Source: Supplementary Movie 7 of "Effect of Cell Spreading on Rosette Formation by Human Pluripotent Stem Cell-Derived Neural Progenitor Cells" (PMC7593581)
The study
The authors differentiate human pluripotent stem cells into a monolayer of neural progenitor cells over 10 days, cut it with a roller tool into small, evenly sized pieces, replate these as colonies on Geltrex, and film how they reorganise, with or without drugs acting on Rho/ROCK signalling.

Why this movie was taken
To follow a drug-treated colony live. Cells are neural progenitors from the 1196a human iPSC line expressing PODXL-GFP (green), a fusion of an apical membrane protein. By its caption the treatment is 10 µM LPA, an activator of Rho/ROCK signalling; the frames carry no drug label, and it is unsure whether this file could instead be the companion movie with 10 µM Y-27632, a ROCK inhibitor. Left: GFP alone. Right: the same field, GFP over transmitted light. Drug and imaging began 2 h after roller-dissociation. Printed clock 00:00 to 13:00 (taken as h:min), 27 frames, so about 30 min apart. Scale bar 100 µm.

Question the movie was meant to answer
Under this treatment, what happens over time to the colony's outline and to the distribution of PODXL-GFP?

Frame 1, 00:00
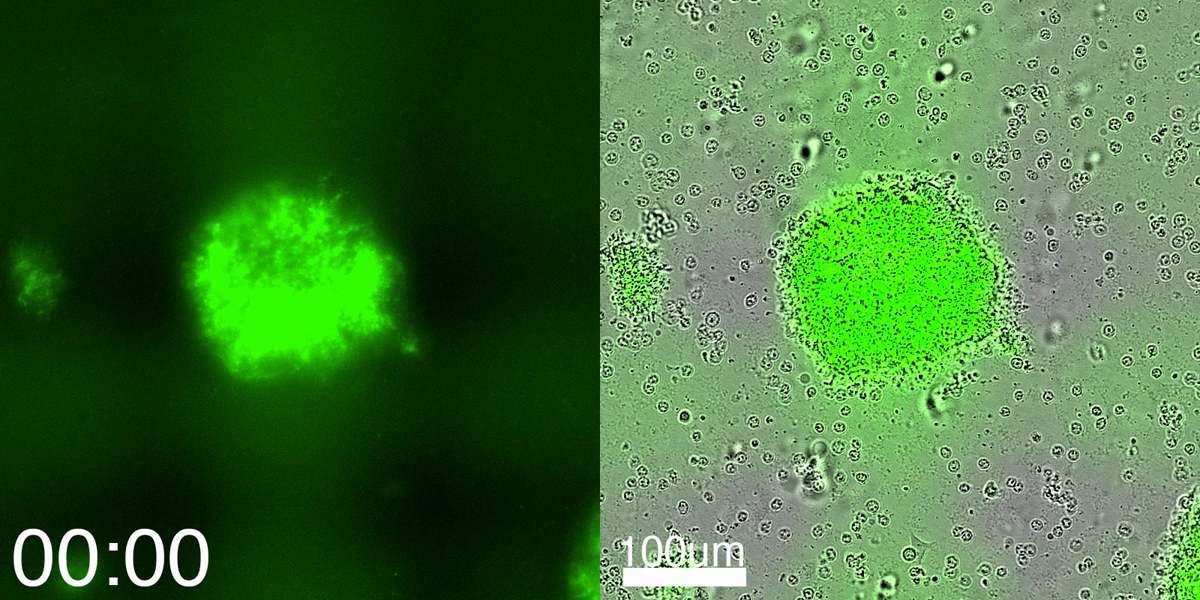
The colony is a cut piece of neural epithelium that has just settled on Geltrex. In the monolayer it came from, each neural progenitor has a free apical face, joined to its neighbours by junctions and an actomyosin belt, and a basal side on the matrix. PODXL is a sialomucin held at the apical membrane through ezrin-type linkers to actin, so PODXL-GFP reports where apical surface lies. In neuroepithelia generally, RhoA activates ROCK, which raises myosin II activity and shrinks apical faces; when cells do this together, they can gather around one lumen as a rosette. The drug tests that step: LPA should strengthen contraction, whereas Y-27632 should weaken it and favour spreading. This frame cannot tell which was added.

Two hours after cutting, the colony is compact and roughly round, nearly 200 µm across, with a ragged rim of small cells or blebs and little sign of spreading. PODXL-GFP covers most of it in uneven patches, strongest over one half, with no single central focus or ring. Apical membrane therefore probably still lies across the broad surface of the piece, not yet gathered into a lumen, although saturation and out-of-focus light hide finer structure. The scattered round bodies around it are probably single cells and remains shed by cutting.

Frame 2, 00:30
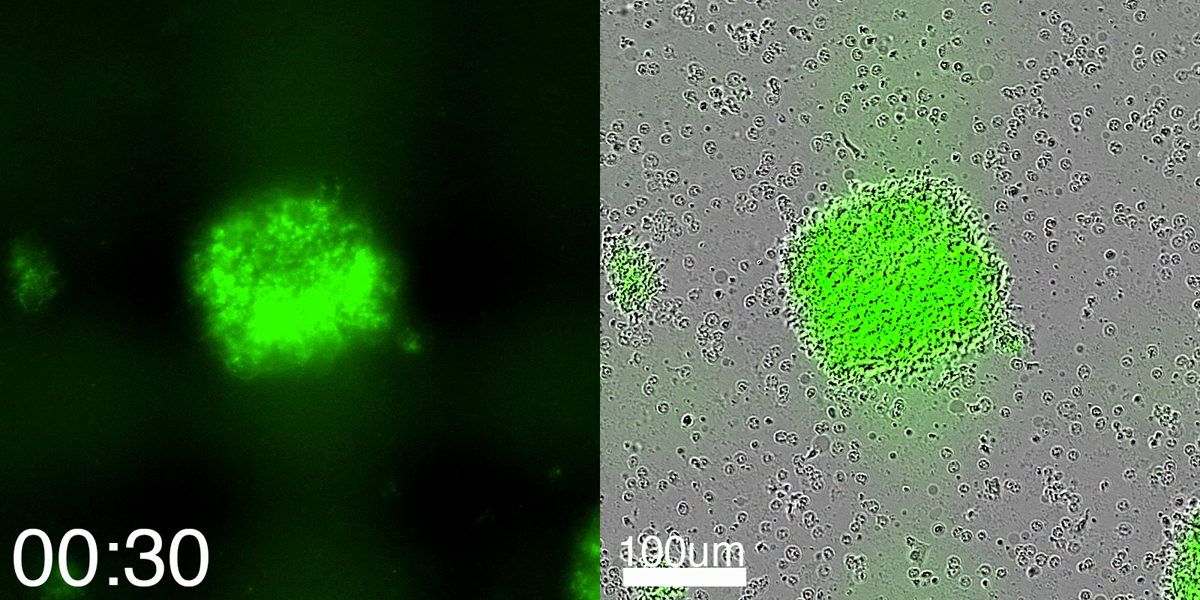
The colony has kept its shape over the first half hour in drug: its progenitors remain packed in a roughly round piece just under 200 µm across, and no sheet of flattened cells extends from the rim. Both drugs can alter myosin activity within minutes in other cells, so a quick response would be possible. In the companion movie captioned Y-27632, the rim had already moved out by nearly 30 µm at this time, whereas here it has moved about 5 µm at most. That is a first, weak hint against ROCK inhibition, since the two pieces may have settled differently.

PODXL-GFP now resolves into grains and patches a few micrometres wide, about the size of single apical faces or parts of them, while the strongest band stays in the same half of the colony. The apical membrane is therefore still spread over many cells, with no shared focus or ring. The smaller saturated area could reflect early apical remodelling, but the background glow fell too, so it does not establish loss of PODXL or apical constriction.

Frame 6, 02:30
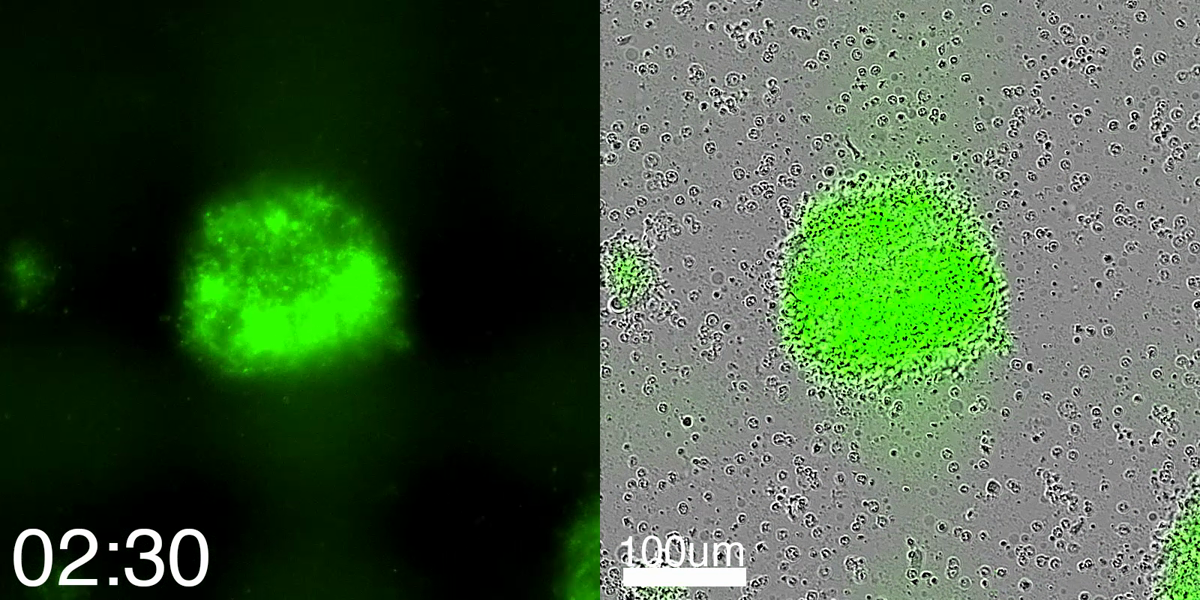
The colony is gathering its apical surface into fewer, larger domains while staying a single compact piece. The fine grains of PODXL-GFP have gradually given way to smoother patches: the strong band is now a continuous arc along one side, and separate clusters have condensed on two other sides, leaving the middle dimmer. Neighbouring progenitors are probably drawing their apical faces together, through actomyosin tension at the junctions or by merging small apical patches. Membrane folding or a shift in focus could also blur grains together, and saturation in the arc prevents any claim that total PODXL rose. The domains are still several and off-centre, so this is not yet a single lumen.

The outline has rounded and smoothed to about 200 µm without shrinking, and the small clump beside it is being drawn into the margin. Its area has grown by only about a quarter. Over the same time, cell cover rose by about half in the untreated PODXL-GFP movie and more than doubled in the one captioned Y-27632, which was already a loose sheet. Held-back spreading therefore fits LPA. In other human neural progenitors LPA causes ROCK-dependent rounding and aggregation (PMC2621239).

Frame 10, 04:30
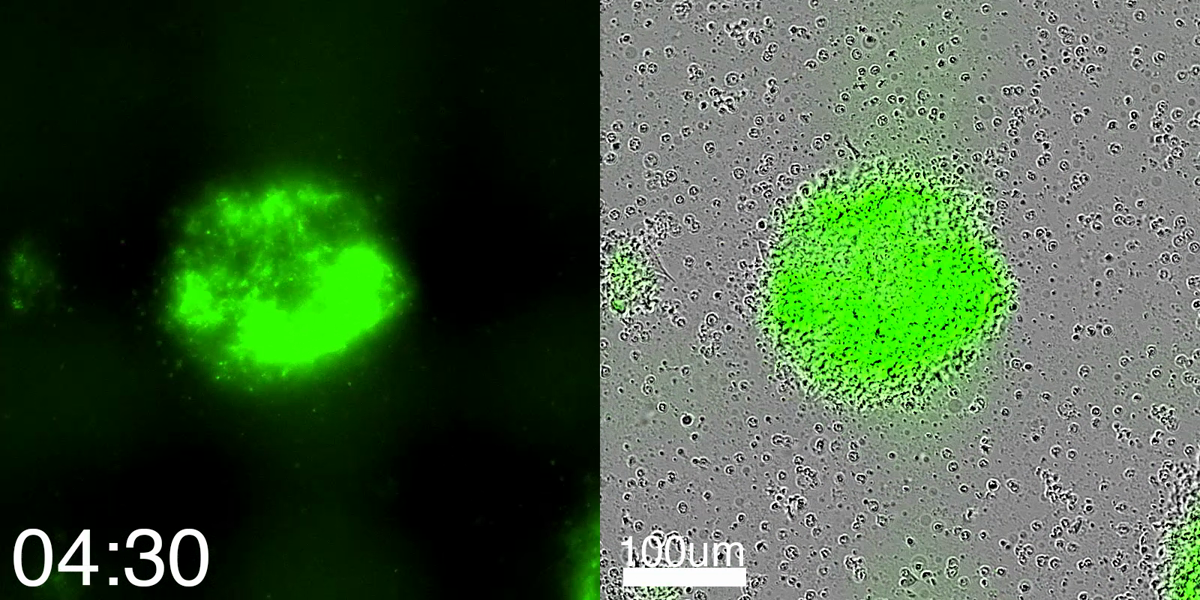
The colony is consolidating its largest apical domain while its margin creeps slowly outward. The PODXL-GFP arc has filled in to a nearly solid crescent with a sharper outer edge, and the patch on the opposite side has also become denser. The cells between them keep only scattered grains, so apical membrane remains in several off-centre domains rather than one lumen. Junctional contraction or folding of the epithelium could be packing apical faces together in the crescent, but saturation and out-of-focus light cannot separate that from added PODXL or a thicker stack of cells.

The outline has widened gradually from about 200 to 220 µm, and a small projection has merged into the margin. PODXL-poor cells form a broader rim outside the crescent, probably by attaching to Geltrex and moving outward. This creep does not argue against LPA, because untreated pieces spread too, and faster: in the untreated PODXL-GFP movie cell cover had doubled by now. Slow spreading together with apical packing is what raised contractility would predict, although the comparison is between single colonies of different size and shape.

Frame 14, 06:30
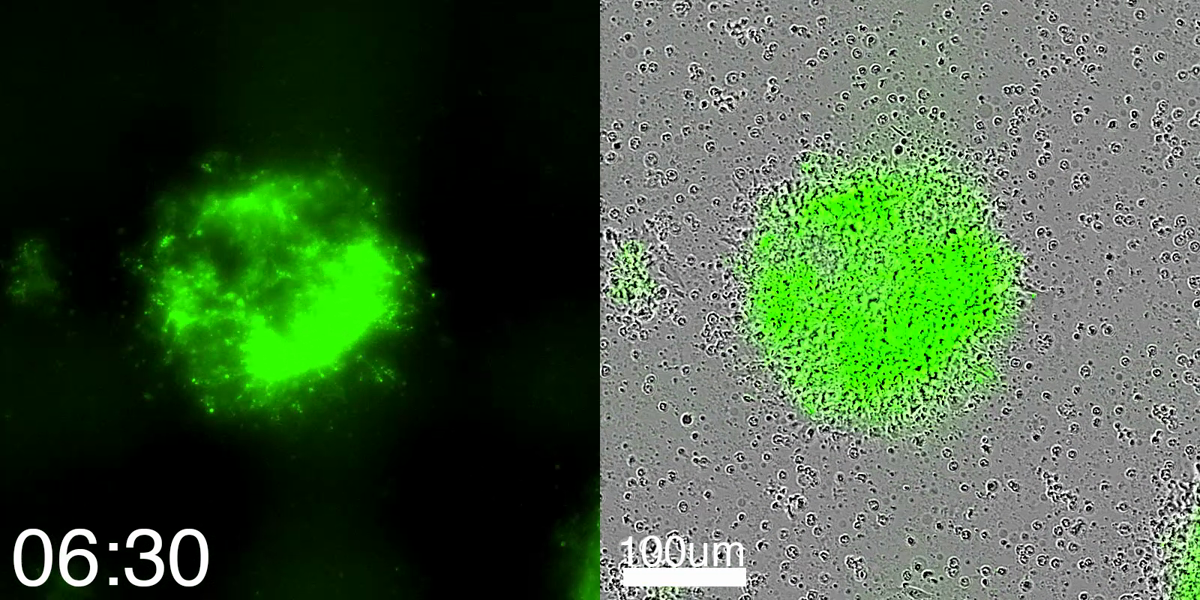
The colony has moved from slow creep to clear spreading, and its outer cells are carrying small amounts of PODXL with them. The outline widened from about 220 to 255 µm and became more lobed, with fine processes on parts of the rim by 06:00, as expected if rim cells grip Geltrex and crawl outward at uneven speeds. From about 05:30, bright PODXL-GFP points multiplied in this rim. They are probably endocytic vesicles or small apical patches on cells pulled away from the larger domains, though flattening could simply bring existing points into focus.

Apical packing peaked at about 05:00 to 05:30. Since then the crescent has persisted as a slightly narrower, straighter bar of nearly unchanged area, but the patch opposite has broken into grains, and PODXL-poor gaps have opened between the domains. Apical membrane thus stays concentrated in one off-centre domain while dispersing elsewhere, with no single lumen. Loosening plus spreading does not mark ROCK inhibition: the untreated PODXL-GFP colony was dispersing its apical domains at this time too. In other human neural progenitors LPA rounding peaks at about 5 h and then reverses (PMC2621239), so a fading LPA response is a plausible reading.

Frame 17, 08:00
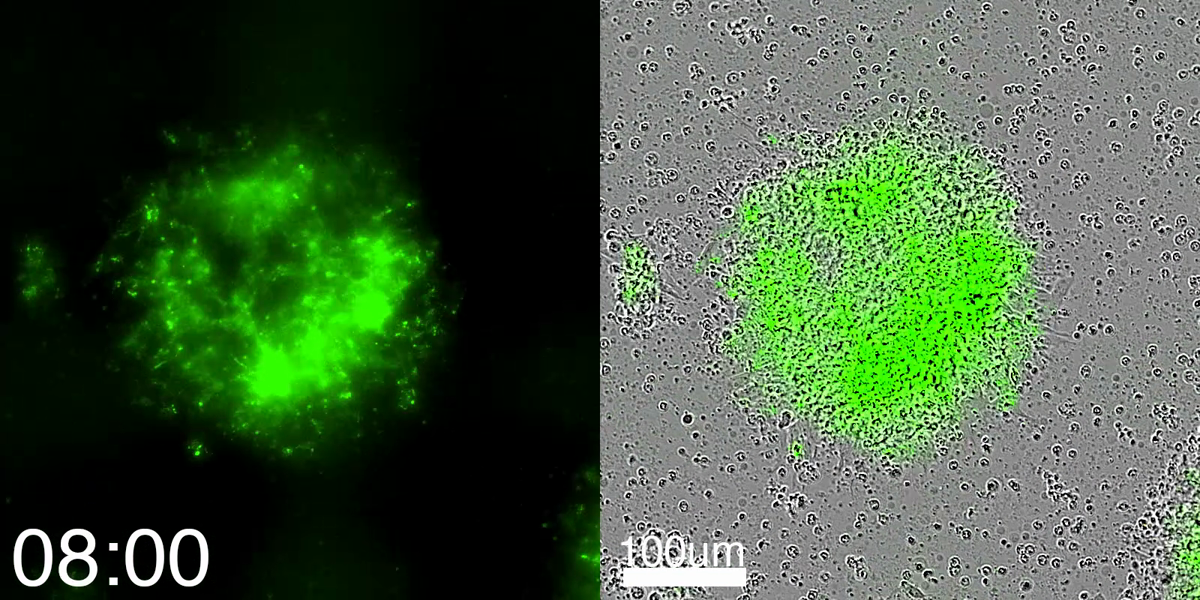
The last large apical domain is breaking up as the colony flattens outward. The PODXL-GFP bar thinned from about 07:00, weakened along its middle by 07:30, and is now two dense foci joined by dimmer, grainy signal. Its saturated area fell steadily, and the opposite patches became more diffuse, so the apical membrane is dispersing across the colony, with no shared lumen.

Over the same 90 minutes the outline widened from about 255 to 290 µm, slightly faster than before, and fine processes project from more of the rim. PODXL-positive points and short streaks extend to this edge, probably endocytic vesicles or apical fragments carried by crawling cells. Outward traction with weak junctional tension could pull the packed apical faces apart. A thinning cell stack would also dim the bar and bring points into focus, so lower signal need not mean PODXL loss.

The untreated PODXL-GFP colony also broke its large domains into separate foci between 05:30 and 08:00, whereas the colony captioned Y-27632 was already dispersed by 02:30. Dispersal plus spreading at this stage is therefore ordinary for these pieces and does not point to ROCK inhibition.

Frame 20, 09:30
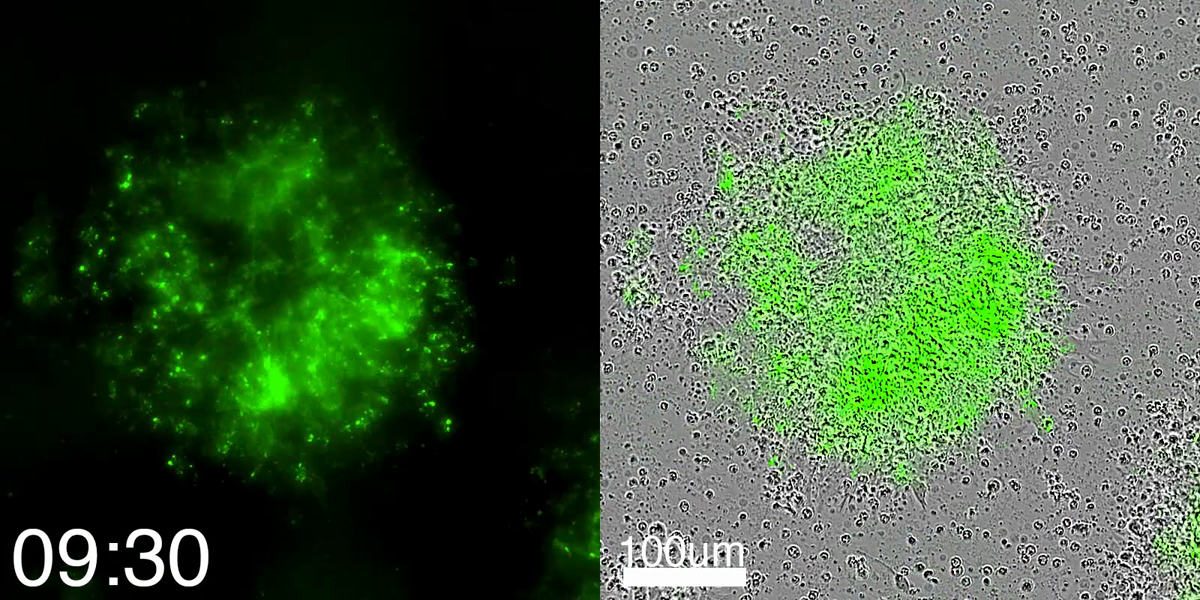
The colony is now spreading as a loose, flattening sheet, and its last packed apical domain is coming apart. The bridge between the two PODXL-GFP foci faded first, by about 08:30 to 09:00. The focus nearer the rim then broke into grains by 09:30, while the other shrank but stayed dense, with faint streaks fanning from it. These streaks may be apical membrane drawn out as attached cells pull apart, or the sides of cells that still converge on a shared apical focus.

Rim cells carried the outline from about 290 to 340 µm, the fastest spreading so far at roughly 30 µm per hour, and discrete PODXL-positive points now dot the broad margin. Apical membrane is therefore probably being split among separating cells or internalised, although thinning also lowers stacked glow and sharpens such points.

The small neighbouring clump loosened and nearly met the advancing rim, and the colony at the field's edge also extended inward. Spreading is thus not peculiar to this piece. Untreated pieces had covered most of their field by now, so spreading after attachment to Geltrex appears to be the default behaviour, delayed here rather than caused by the drug.

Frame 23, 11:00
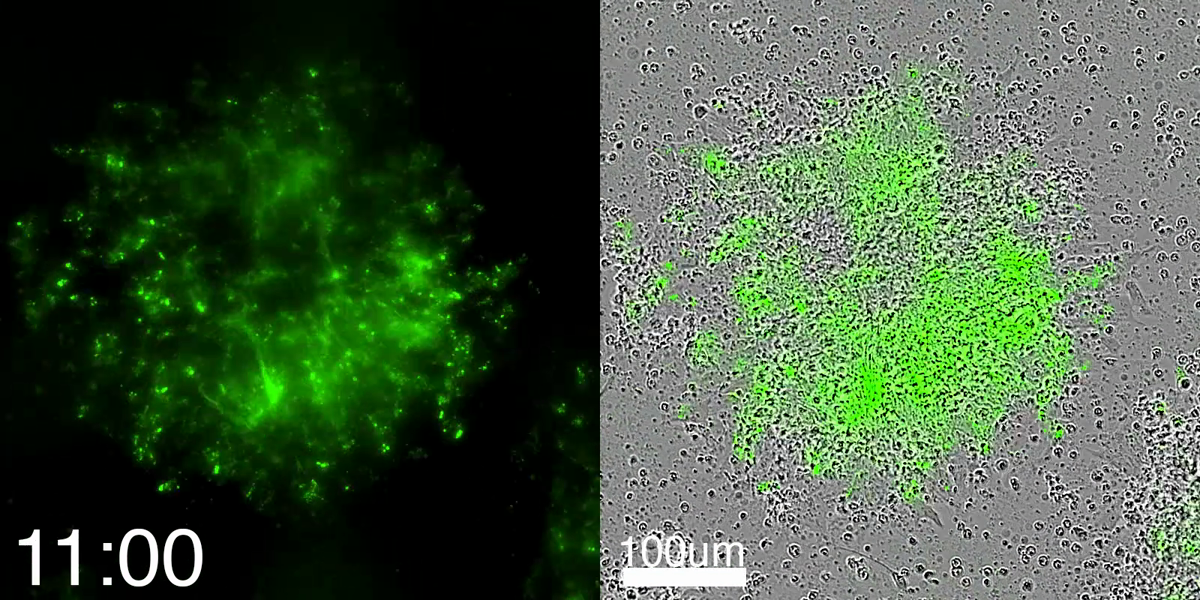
The colony is shifting from even spreading to ragged outgrowth, with rim cells advancing as separate lobes and small groups. Its main outline widened from about 340 to 365 µm, about half the previous rate, and met the loosened neighbouring clump. PODXL-poor gaps opened between lobes, and by 11:00 thin processes and a few elongated cells lay beyond the edge. In other human neural progenitors LPA makes cells retract extensions and aggregate, but the effect is transient and gone by 18 h (PMC2621239). Elongated rim cells also appear in the untreated PODXL-GFP movie, so processes this late do not identify the drug.

The last dense PODXL-GFP focus shrank steadily from a broad patch to a narrow wedge, drawing out into thin strands by 11:00. Outward traction is probably stretching the remaining apical membrane or cell processes attached there, though local contraction could also narrow it. The grainy domain near the rim thinned further, and rim points became coarser clusters, perhaps fused endocytic vesicles or apical fragments. Total signal fell by only about a tenth, so PODXL is mainly being redistributed, with no visible shared lumen.

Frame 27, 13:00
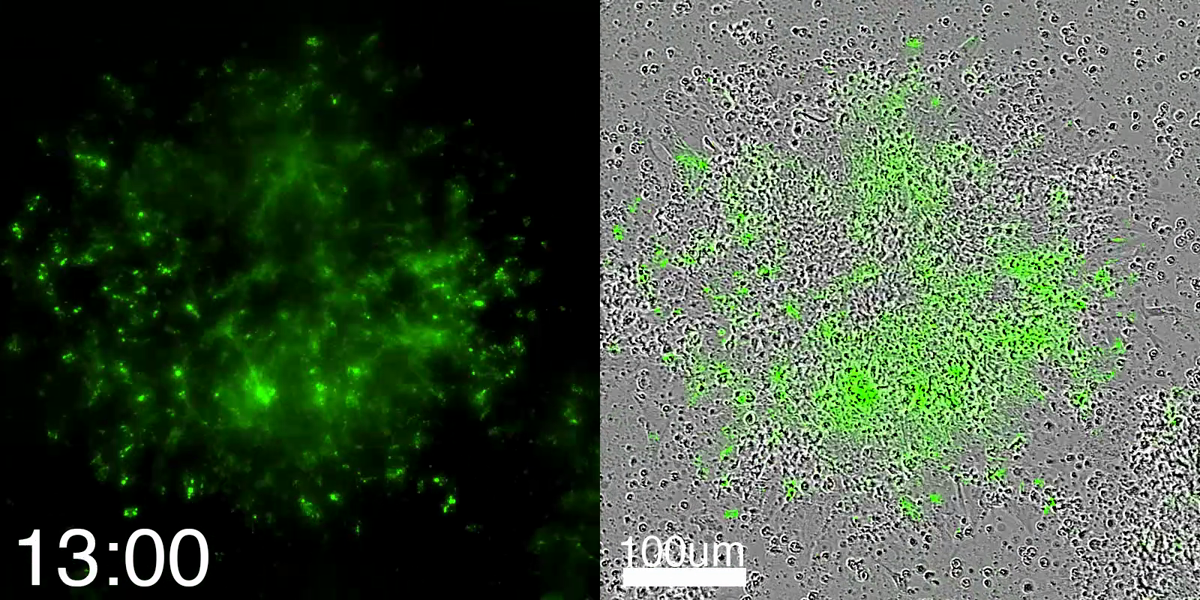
The colony ends the movie as a loose, spreading sheet with no visible ring or central lumen. Rim cells carried its main outline from about 365 to 400 µm, and long thin processes now project from several margins. Small PODXL-positive clusters at the edge moved outward and separated from the main signal, probably riding on individual cells.

Inside, a PODXL-poor gap opened by about 12:30 within the grainy domain near the rim, leaving separate streaked patches. The last dense focus became more compact and kept its strand until 12:30, then turned slightly dimmer and more granular as the strand faded. It still survives, so a small rosette-like apical focus cannot be excluded. Total signal fell by about a quarter. Apical membrane is probably being fragmented or internalised as cells separate, although thinning and bleaching could also lower the diffuse glow.

Over 13 hours, early apical gathering thus gave way to dispersal and spreading. The untreated PODXL-GFP colony spread sooner, and its remaining signal ended concentrated in several compact foci; the colony captioned Y-27632 spread from the first half hour. Being the slowest of the three fits the captioned LPA and is the opposite of what ROCK inhibition should do, although each movie shows few colonies of unequal size.

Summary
Neural progenitors keep PODXL on their apical membrane, and junctional actomyosin under Rho/ROCK control can draw their apical faces together while adhesion to Geltrex pulls cells outward. In this colony, apical gathering came first and spreading then prevailed. At 00:00 the piece was compact, just under 200 µm across, with patchy PODXL-GFP over most of it. By 02:30 to 04:30 the signal had condensed into an off-centre crescent and smaller domains, while the margin crept outward to about 220 µm. Packing peaked at about 05:00 to 05:30. From about 05:30 PODXL-positive points multiplied in the rim, and by 06:30 the smaller domains were loosening. The crescent thinned from about 07:00 and split into two foci by 08:00. One focus was grainy by 09:30, with the colony near 340 µm; the other survived to 13:00, smaller and dimmer. The colony ended as a ragged sheet about 400 µm wide with long processes. A contractile phase that faded, letting outward traction win, probably explains this, although neither force was measured. In other human neural progenitors LPA causes ROCK-dependent rounding that peaks at about 5 h and is gone by 18 h (PMC2621239).

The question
The outline stayed compact for about 2.5 h, crept outward until 04:30, then spread fastest around 08:00 to 09:30 and reached roughly double its starting width by 13:00. PODXL-GFP first gathered into a few domains (02:30, 04:30), then dispersed into grains, streaks and rim clusters (06:30, 09:30, 13:00), without forming a visible single lumen; a small rosette at the surviving focus cannot be excluded. The movie answers the question clearly for the outline, but only partly for apical membrane, because early saturation, thinning and possible bleaching limit intensity claims. The companion movies give the comparison this one lacks. Untreated pieces also spread and break up their large apical domains, with cell cover doubling by 04:30, and the piece captioned Y-27632 spread from the first half hour. This colony was the slowest, so the captioned LPA is the better reading: it appears to delay spreading, not abolish it. A swap with the Y-27632 movie would require ROCK inhibition to slow spreading. The size of the effect stays uncertain, because each condition shows few colonies of unequal size and thickness.

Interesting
1. The domain that was strongest at 00:00 was the last to break up, and part of it survived to 13:00. Its cells may have stronger junctions, or the piece may be thicker or folded there. Persistence is clear; the cause is uncertain. Confocal stacks with ZO-1 and phospho-myosin staining at 04:30, 09:30 and 13:00 would distinguish these and show whether the survivor is a rosette.

2. PODXL-positive points appeared in the rim before the crescent split, and later formed coarser clusters that moved outward. Rim cells may internalise apical membrane as they lose epithelial contacts, or may carry surface fragments. I am confident of the outward movement, but not of the compartment. Similar points appear at the rim of the untreated colony, so they probably belong to spreading itself. Surface PODXL antibody on unpermeabilised cells, with Rab11 or EEA1 staining, would test this.

3. Many round bodies around the colony stayed round while colony cells spread. They may be dead, or may need neighbours to attach. Many also stayed round in the movie captioned Y-27632, which makes death more likely, but I cannot follow each one. A viability dye, and replating sorted live single cells with each drug, would separate these.

